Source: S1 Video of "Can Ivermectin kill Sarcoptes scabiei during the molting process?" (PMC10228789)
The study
The authors collect molting Sarcoptes scabiei mites from skin crusts of naturally infected rabbits, observe their molt in vitro, and test the activity of ivermectin on molting mites and on adult females. The life cycle has three molts: larva to protonymph, protonymph to tritonymph, and tritonymph to adult.

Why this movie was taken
It appears to belong to the basic description of the molt; the caption says only that it shows a mite about to molt. A single mite is seen in one panel under transmitted light, with no label or fluorescent marker, so colours and dark areas are the natural look of the animal. Mites taken as molting were covered with an outer cuticle. For the molt observations, they were placed on glass slides and incubated at 35°C and 80% relative humidity. The stage and sex of this mite, the magnification, the frame interval and the real duration are not stated. Ivermectin treatment is not mentioned for this movie. No clock or scale bar is visible in the frames supplied.

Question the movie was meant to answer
What does a mite that is about to molt look like, and what, if anything, does it do?

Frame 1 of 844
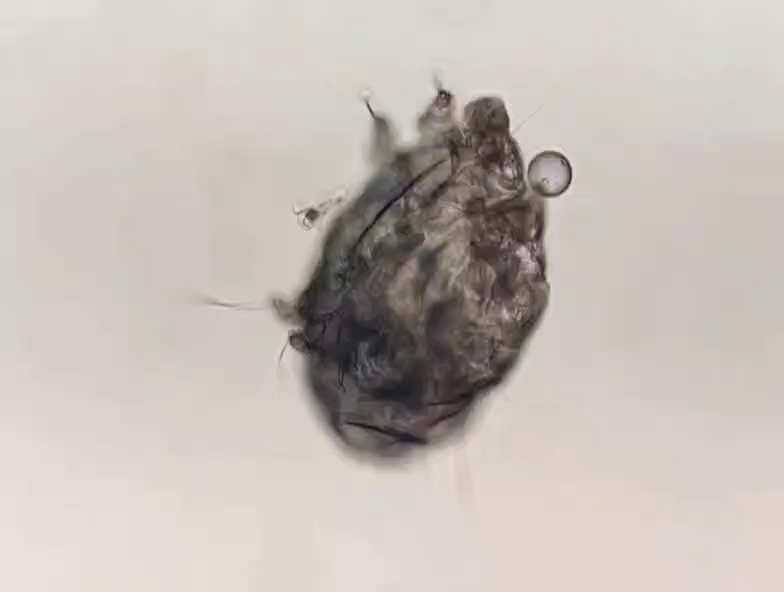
The animal is a single *Sarcoptes scabiei* mite, whose body is enclosed by a cuticle that the underlying epidermis secretes. This cuticle can stretch only so far, so each move from larva to protonymph, tritonymph and adult requires a new one. In mites and other arthropods generally, ecdysteroid hormones trigger the epidermis to detach from the old cuticle and lay down a new one beneath it. The next stage then lies inside the old skin, usually inactive, until muscular effort and body-fluid pressure split it. The movie asks what this animal looks like shortly before that, and whether it moves.

Here the mite is still enclosed and its outline is unbroken, with no visible split or emerging limb. The tanned, sclerotized mouthpart region marks the front, beside short legs with slender stalked tips, and long bristles trail from leg stumps on the flank. Sharp dark creases cross the front flank and rear; they may be folds in a loosening outer cuticle, though ordinary body folds could look similar. The dense, mottled interior probably combines gut contents, tissue and overlapping cuticle, so a second set of legs cannot be made out with confidence. The legs cannot all be counted, leaving the stage open, and one frame cannot tell quiescence from activity.

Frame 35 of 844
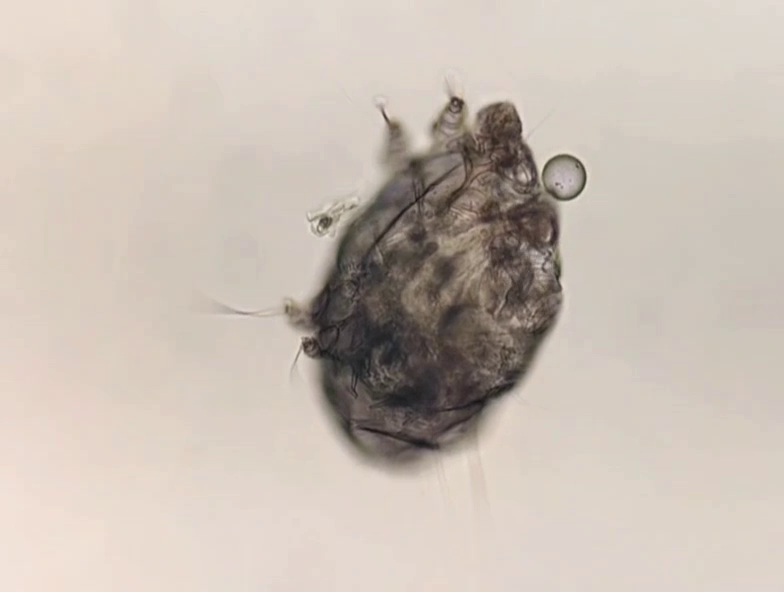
The mite makes no leg stroke through this interval. Its mouthparts, front legs and hind leg stumps keep the same positions relative to one another, and the whole animal shifts with the nearby debris, so this is movement of the field, not walking. Inside that still frame, the pale fan of lines behind the mouthparts slides by about 1% of body length away from the stump-bearing flank. A slight roll of the trunk would do this. Refocusing also alters the pattern, so it cannot be read as gut or muscle movement.

The sharper focus shows more anatomy. The front legs are ringed by segments and end in stalked pads, the attachment organs *Sarcoptes* uses to grip skin. The fan is probably cuticular striations, whose pleats let the body wall stretch, though muscle fibres could look similar. On the shoulder opposite these legs a blurred, rounded tip lies against the bubble; it could be the end of a front leg on that side. The long flank crease keeps its shape, as expected of a fixed fold or cuticle edge rather than a spreading split.

Lack of leg movement fits premolt quiescence, when muscles are being re-anchored to new cuticle in arthropods generally, but so short a sample cannot exclude a resting, weakened or dead mite.

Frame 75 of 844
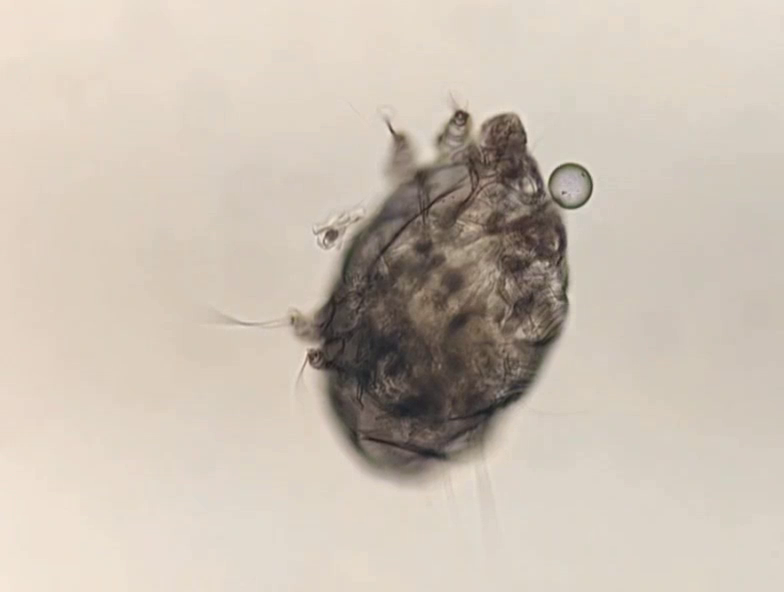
The mite makes no leg stroke and its outer covering stays closed, but its trunk continues a slow, slight shift. Mouthparts, ringed front legs and hind leg stumps keep their spacing and angles, while the fan of lines slides about another 1% of body length away from the stump-bearing flank. On the opposite shoulder, the rounded tip that lay against the bubble sinks out of view and the notch beside the mouthparts begins to fill. Surface lines, shoulder tip and outline changing together fit a small roll of the trunk better than movement inside the gut. It could be a weak muscular pull or passive settling. The long flank crease neither lengthens nor opens, which argues against shedding having begun.

As focus shifts, fine parallel ridges and a thin bristle become clearer on the rear flank opposite the leg stumps. The ridges are probably pleated cuticle, known in *Sarcoptes* to let the body wall expand.

A paler, emptier rim lies outside the mottled interior along the front flank and rear. It could be a gap where the old cuticle has lifted from the new animal, as expected after detachment, but thin body edges also transmit more light. No second outline or folded set of legs settles this.

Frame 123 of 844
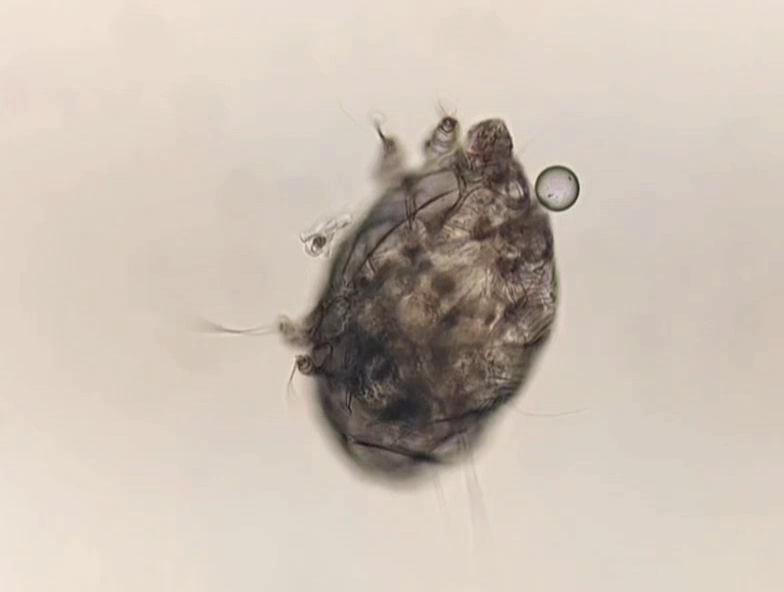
The mite makes no leg stroke and its old covering is still closed, while the slow shift of the trunk carries on. The ringed front legs, hind leg stumps and rear crease keep their arrangement as the whole animal drifts with its surroundings. Against them, the fan of lines moves roughly another 1% of body length away from the stump-bearing flank. The mouthparts come very slightly closer to the body, and the flank opposite the stumps looks smoother. A small roll would produce all of these together; a weak muscular pull could cause it, but so could passive tilting.

Rounded dark patches inside the body do not move quite in step. One in the rear middle moves forward by about 1.5% of body length, closing slightly on its neighbour in front. Patches at different depths would separate or close up in this way as a body tilts, so this does not show gut churning or fluid being driven forward. They are probably gut contents or excretory deposits.

Quiescence remains the best reading, but nothing here proves that the mite is alive or that a new stage is complete inside.

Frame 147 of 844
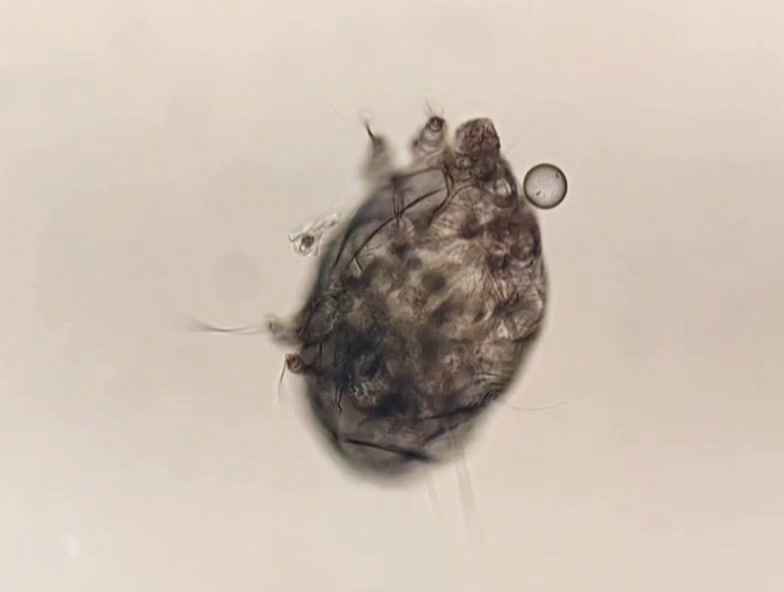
The mite stays quiescent and its covering remains closed. The mouthparts, front legs and hind leg stumps again shift together with the bubble and debris beside them, and neither the front-flank crease nor the rear crease lengthens or opens. The slight approach of the mouthparts to the body noted earlier does not develop into a stroke or repeated pull, so it is weak evidence for muscle activity.

On the flank opposite the leg stumps, fine lines and small folds become crisper, some gathering toward the body edge. They are probably pleats in the cuticle coming into focus. A slight muscular pull on the body wall could also bunch it, but the legs make no matching movement and the dark internal patches keep their arrangement. There is therefore no sign of the body-fluid surge that would strain the old skin toward splitting. Whether a new cuticle lies beneath these folds remains unresolved.

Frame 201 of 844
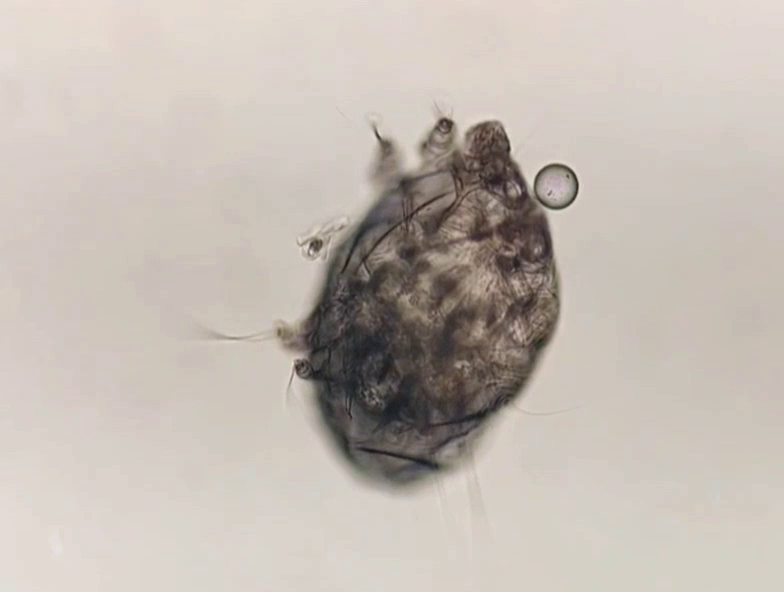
The mite remains quiescent with its old covering closed, so shedding has not visibly begun. Its front legs and hind leg stumps keep their angles, and neither long crease opens. Tiny shifts between body and bubble are within what drift, tilt and refocusing could produce, and no repeated pull follows the earlier hint of one at the mouthparts.

On the shoulder opposite the extended front legs, a pale oval at the mouthpart base and a rounded, ringed structure behind it stay in place. They could be leg bases, legs tucked against the body, or legs of the next stage folded under the old skin. Mites generally form new legs beneath the old cuticle, but no segments or claws confirm that here.

The fan of lines and the dark patches keep their arrangement as clarity changes, giving no sign of gut churning or a body-fluid surge. Whether the mite is alive stays unproven.

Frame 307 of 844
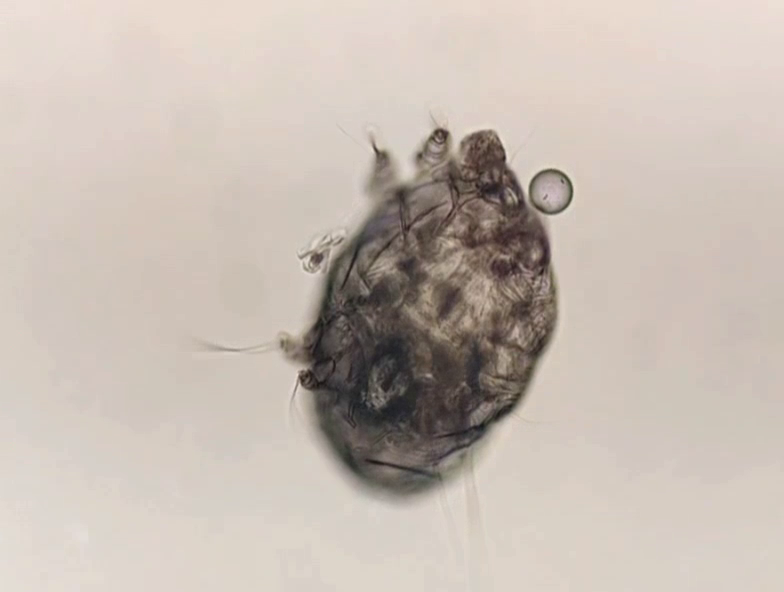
The mite stays quiescent, and its covering remains closed. Mouthparts, front legs, hind leg stumps, bubble and debris turn slightly as one, so the rotation belongs to the view rather than to the animal, and the rear crease neither lengthens nor gapes. Relative to the legs, the mid-body dark patches shift about 1% of body length away from the stump-bearing flank and the rear crease about as far toward it. That is the kind of small twist or tilt the trunk showed before, and it has no abrupt step that would suggest a twitch.

Inside, near the hind leg stumps, a pale granular patch gradually sharpens within a darker surround. It could be a food or waste mass in the hind part of the gut; mites of this group generally hold guanine-rich waste there. Its gradual clearing might suggest slow gut movement, but the thin bristle on the opposite flank blurs over the same period, so a change of focal depth explains it more simply.

Short dark rods now stand out near both front and hind legs. I earlier grouped the front ones with cuticle creases, but some are probably apodemes, the hardened internal struts that anchor leg muscles, so they are weak evidence for a loosening skin. Neither life nor a finished new stage is shown.

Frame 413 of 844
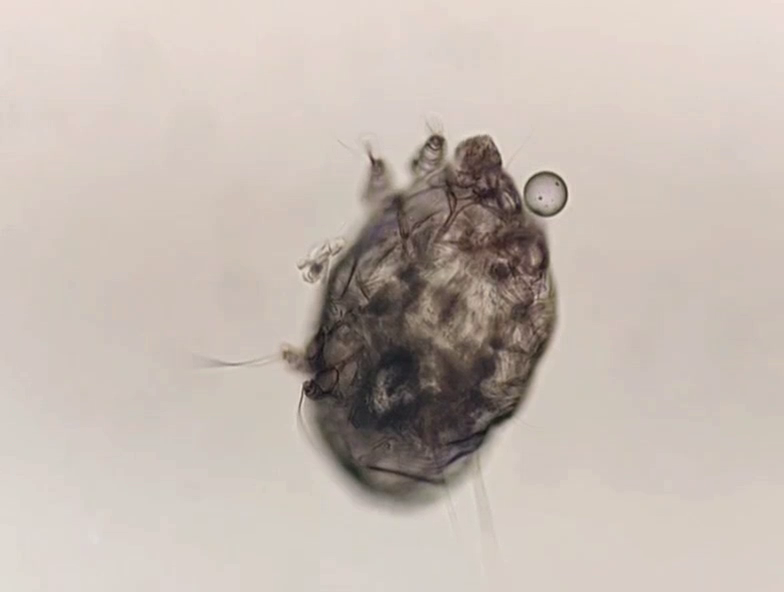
The mite remains quiescent inside a closed covering. Its mouthparts, front legs, hind leg stumps and the neighbouring bubble and debris turn slightly together, with no leg stroke, and the rear crease does not gape.

The skeleton that its leg muscles pull on is now clearer. A forked dark strut sharpens just behind the mouthparts, and looped struts stand out at the hind leg stumps. In *Sarcoptes*, the apodemes of the first legs join at the midline of the underside in a Y, so this fork is probably that structure. It strengthens the apodeme reading and further weakens those front lines as evidence of loosening skin.

If the fork marks the midline, the ringed structures on the opposite shoulder lie roughly where the other front legs should be. They are then more likely this stage's own legs, seen end-on in a tilted body, than legs of the next stage, though hidden new legs are not excluded.

The pale granular patch creeps forward by about 1% of body length while its edges change with focus. So small and slow a shift could be tilt, and gut movement is not shown.

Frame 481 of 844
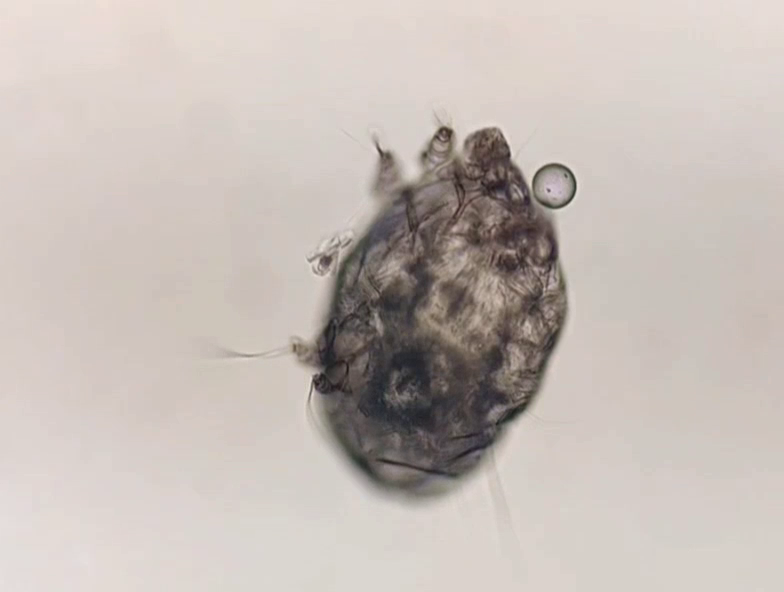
The mite stays quiescent inside a closed covering, though its trunk changes shape slightly late in the interval. Its mouthparts, front legs, hind leg stumps and rear crease shift together with the bubble, with no leg stroke and no widening of the crease. The pale granular patch, which had been creeping forward, turns back toward the rear by 1–2% of body length, and the rear flank opposite the stumps moves outward by about 2% of body width. Outline and interior changing together point to a small tilt or slow flexing of the trunk more than to movement of the gut alone. Focus changes too, so I would not call it a muscular contraction.

The stage can be narrowed. On one side of the mouthparts the mite carries two front legs, and farther back on that flank two separate stumps, each with its own bristle. If these are the third and fourth legs of one side, the animal has four pairs and is not a six-legged larva [PMC10801366], which revises my earlier view that the stage was open. If the authors' premolt label is right, it is probably a nymph, preparing to become a tritonymph or an adult. Neither a new cuticle nor life is shown directly.

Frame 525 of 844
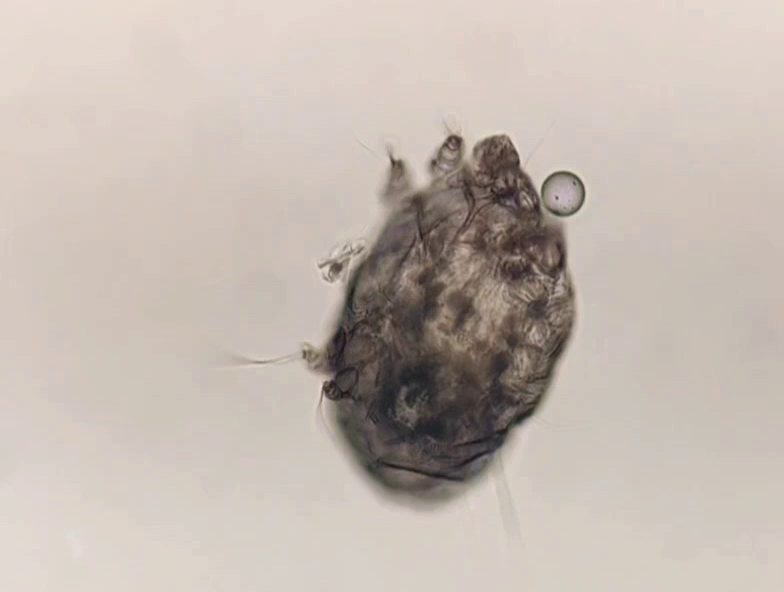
The mite makes no leg stroke and its covering stays closed, but the trunk shifts slowly inside the fixed frame of its legs. Mouthparts, front legs and hind leg stumps keep their spacing and the rear crease does not gape. Meanwhile the granular patch moves about 2% of body length rearward, the mid-body patch and fan slide toward the stump-bearing flank, and the opposite rear flank draws back in by about 2% of body width. This reverses the slow shift seen early in the movie. A rocking or pitching of the whole trunk accounts for surface lines, gut contents and outline all moving. A slow muscular flexing is possible, and focus changes over the same period, so neither a contraction nor gut activity is proven.

The refocusing shows how the legs are tied into the body wall. At the rearmost stump a strut now appears as a closed loop, probably an apodeme on which leg muscles insert. On the opposite shoulder, fine lines spread rearward from the ringed structures; they could be cuticle pleats gathered around leg bases or muscle fibres. Either modestly favours these being the current stage's own legs, though folded new legs remain possible. Life remains unproven.

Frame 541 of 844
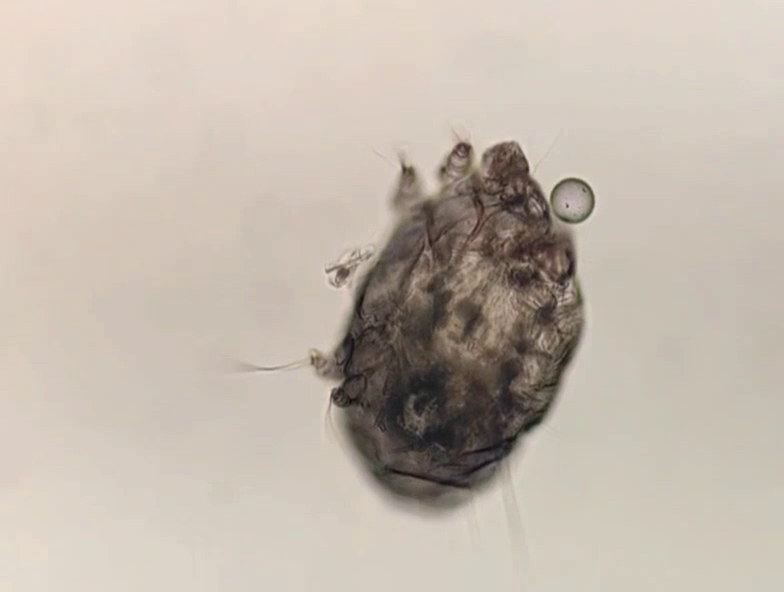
The mite stays quiescent, with its old covering closed. Mouthparts, front legs, hind leg stumps, rear crease and bubble all drift by nearly the same amount. The slow rocking of the trunk has almost stopped: the granular patch and dark patches move by less than half a percent of body length, and the opposite flank holds its outline. There is no sign of gut churning or of fluid being driven forward to split the skin.

Two long, faint bristles trail from the rear, the weaker one clearing again as the focus changes. These are probably a pair of terminal bristles, though they could belong to the hind legs of the far side. On the near flank both hind stumps carry bristles. In *Sarcoptes* the adult male's fourth legs end in stalked pads, whereas the adult female's third and fourth legs end in long setae [PMC5477759], so this argues against a male. Nymphs generally share the bristled pattern, so calling this a nymph still rests on the authors' premolt label.

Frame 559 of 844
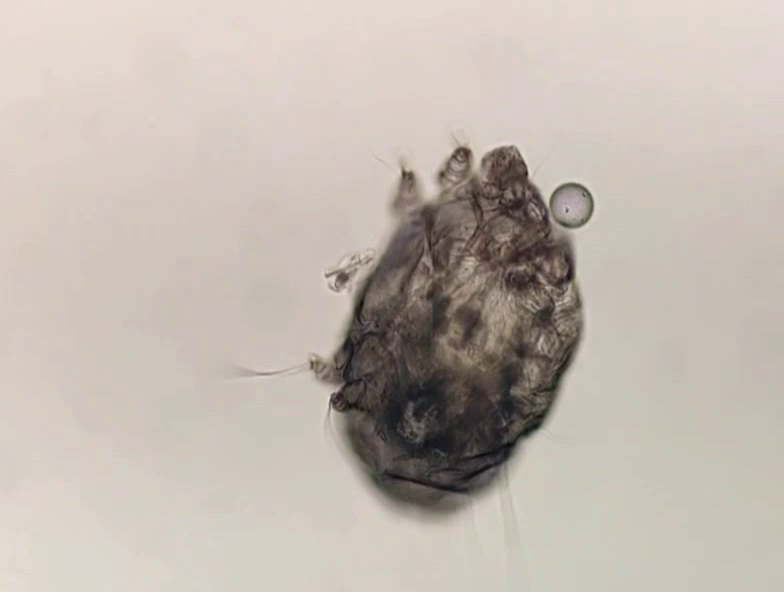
The mite remains quiescent inside its closed covering. Mouthparts, ringed front legs, hind leg stumps and rear crease move with the bubble and debris by nearly the same small amount, so I see no leg stroke, body contraction or spreading split. The dark patches and the pale granular patch also keep their places, giving no sign of gut churning or a body-fluid surge.

A change of focal depth adds some anatomy. A narrow strut running rearward from near the second front leg becomes clearer while the forked strut behind the mouthparts softens. It is probably that leg's own apodeme: in *Sarcoptes* the second-leg apodemes stay separate, whereas the first pair meet in the Y. This again favours muscle supports over loosening skin.

The fan of lines and the short ridges along the opposite flank become crisper together, which modestly favours pleated cuticle over muscle for the fan. No second cuticle is resolved, and life remains unproven.

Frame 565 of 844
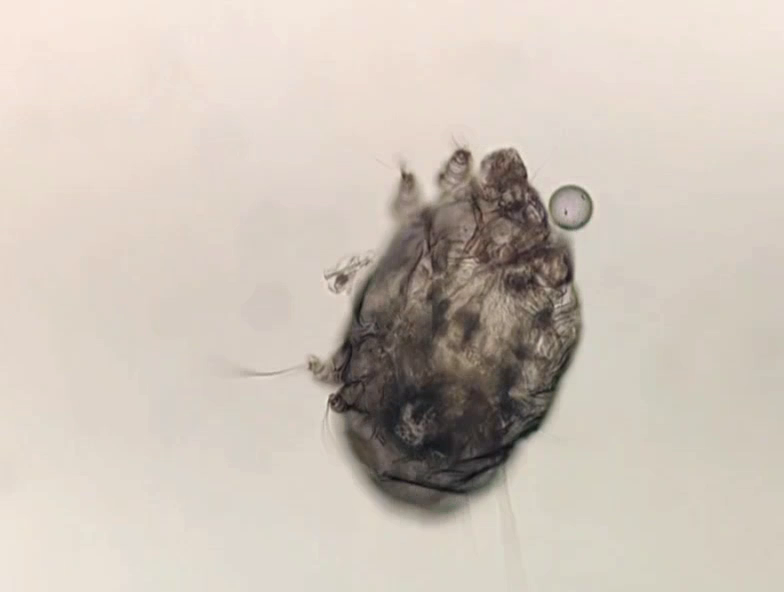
The mite stays quiescent, and its old covering remains closed. The mouthparts, front legs and bubble make almost the same tiny shift, while the hind stumps keep their angles. Any front-to-rear difference is no larger than the frame-to-frame jitter, so it is not evidence of a muscular pull. The rear crease looks slightly darker but neither lengthens nor opens, and the granular patch and dark patches keep their arrangement. The overall brightening is a change in exposure, not clearing of the gut or tissues.

These six frames add little on their own. Detachment and secretion of new cuticle are slow processes in arthropods generally and would probably not show over so short a stretch. What could show quickly is a leg twitch or a surge of body fluid against the old skin, and neither appears. The mite is therefore not visibly working to shed, though whether it is alive remains unproven.

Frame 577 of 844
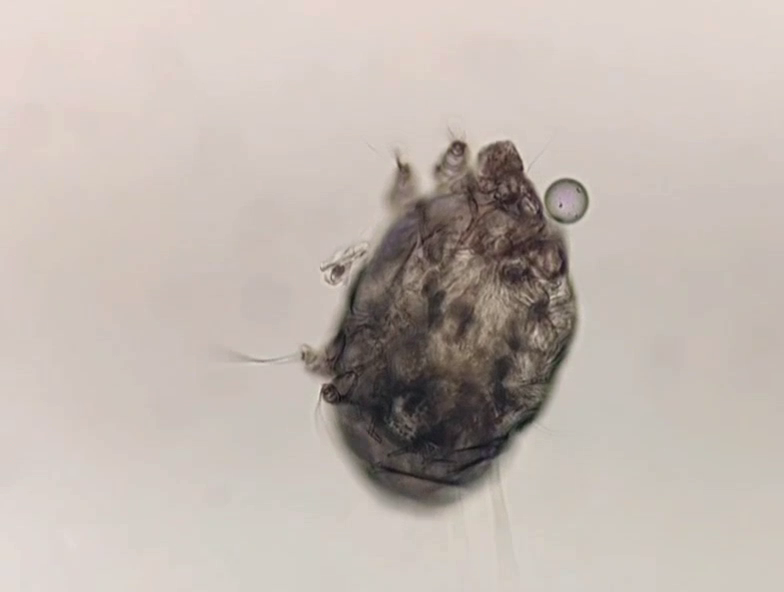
The mite remains quiescent, its old covering closed. The mouthparts, front legs, hind stumps and rear crease turn very slightly together with the bubble and the debris beside the flank. This is a rotation of the view, not a leg stroke or body bend. The crease does not gape, and the dark patches keep their spacing. The granular patch dims as the focal depth changes, so gut emptying is not shown.

On the flank opposite the hind stumps, fine lines now visibly converge on a dark spot behind the ringed structures. The spot is probably where a muscle anchors to the body wall and puckers the pleated cuticle, or the base of a leg hidden on that side; muscle fibres converging on an attachment would look similar. The fan of lines therefore may not be cuticle alone, which tempers my earlier preference for pleats. The pattern stays fixed rather than tightening, so it shows anatomy, not contraction, and whether the mite is alive remains open.

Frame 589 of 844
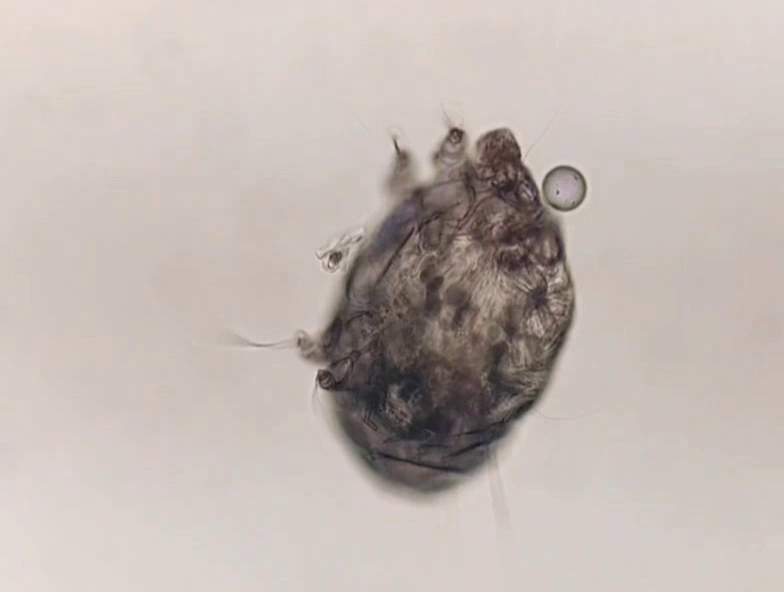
The mite remains quiescent, with its old covering closed. Mouthparts, front legs, hind stumps, bubble and debris drift together almost equally, so no leg stroke or body contraction is evident. The rear crease does not open, and the dark patches and granular patch keep their arrangement, giving no sign of a body-fluid surge.

A shift in focal depth sharpens the flank opposite the hind stumps, together with its fine bristle. The lines there now radiate from several sides of the dark spot rather than fanning in from one. Such a rosette fits pleated cuticle puckered around a fixed anchor better than a single muscle bundle, so it tilts the reading back toward pleats. The anchor is probably a muscle attachment on the body wall. The spot also lies well forward of the hind stumps' level, which makes a hidden third-leg base less likely, though body tilt could mislead. The rosette does not tighten, so muscle activity and life remain unproven.

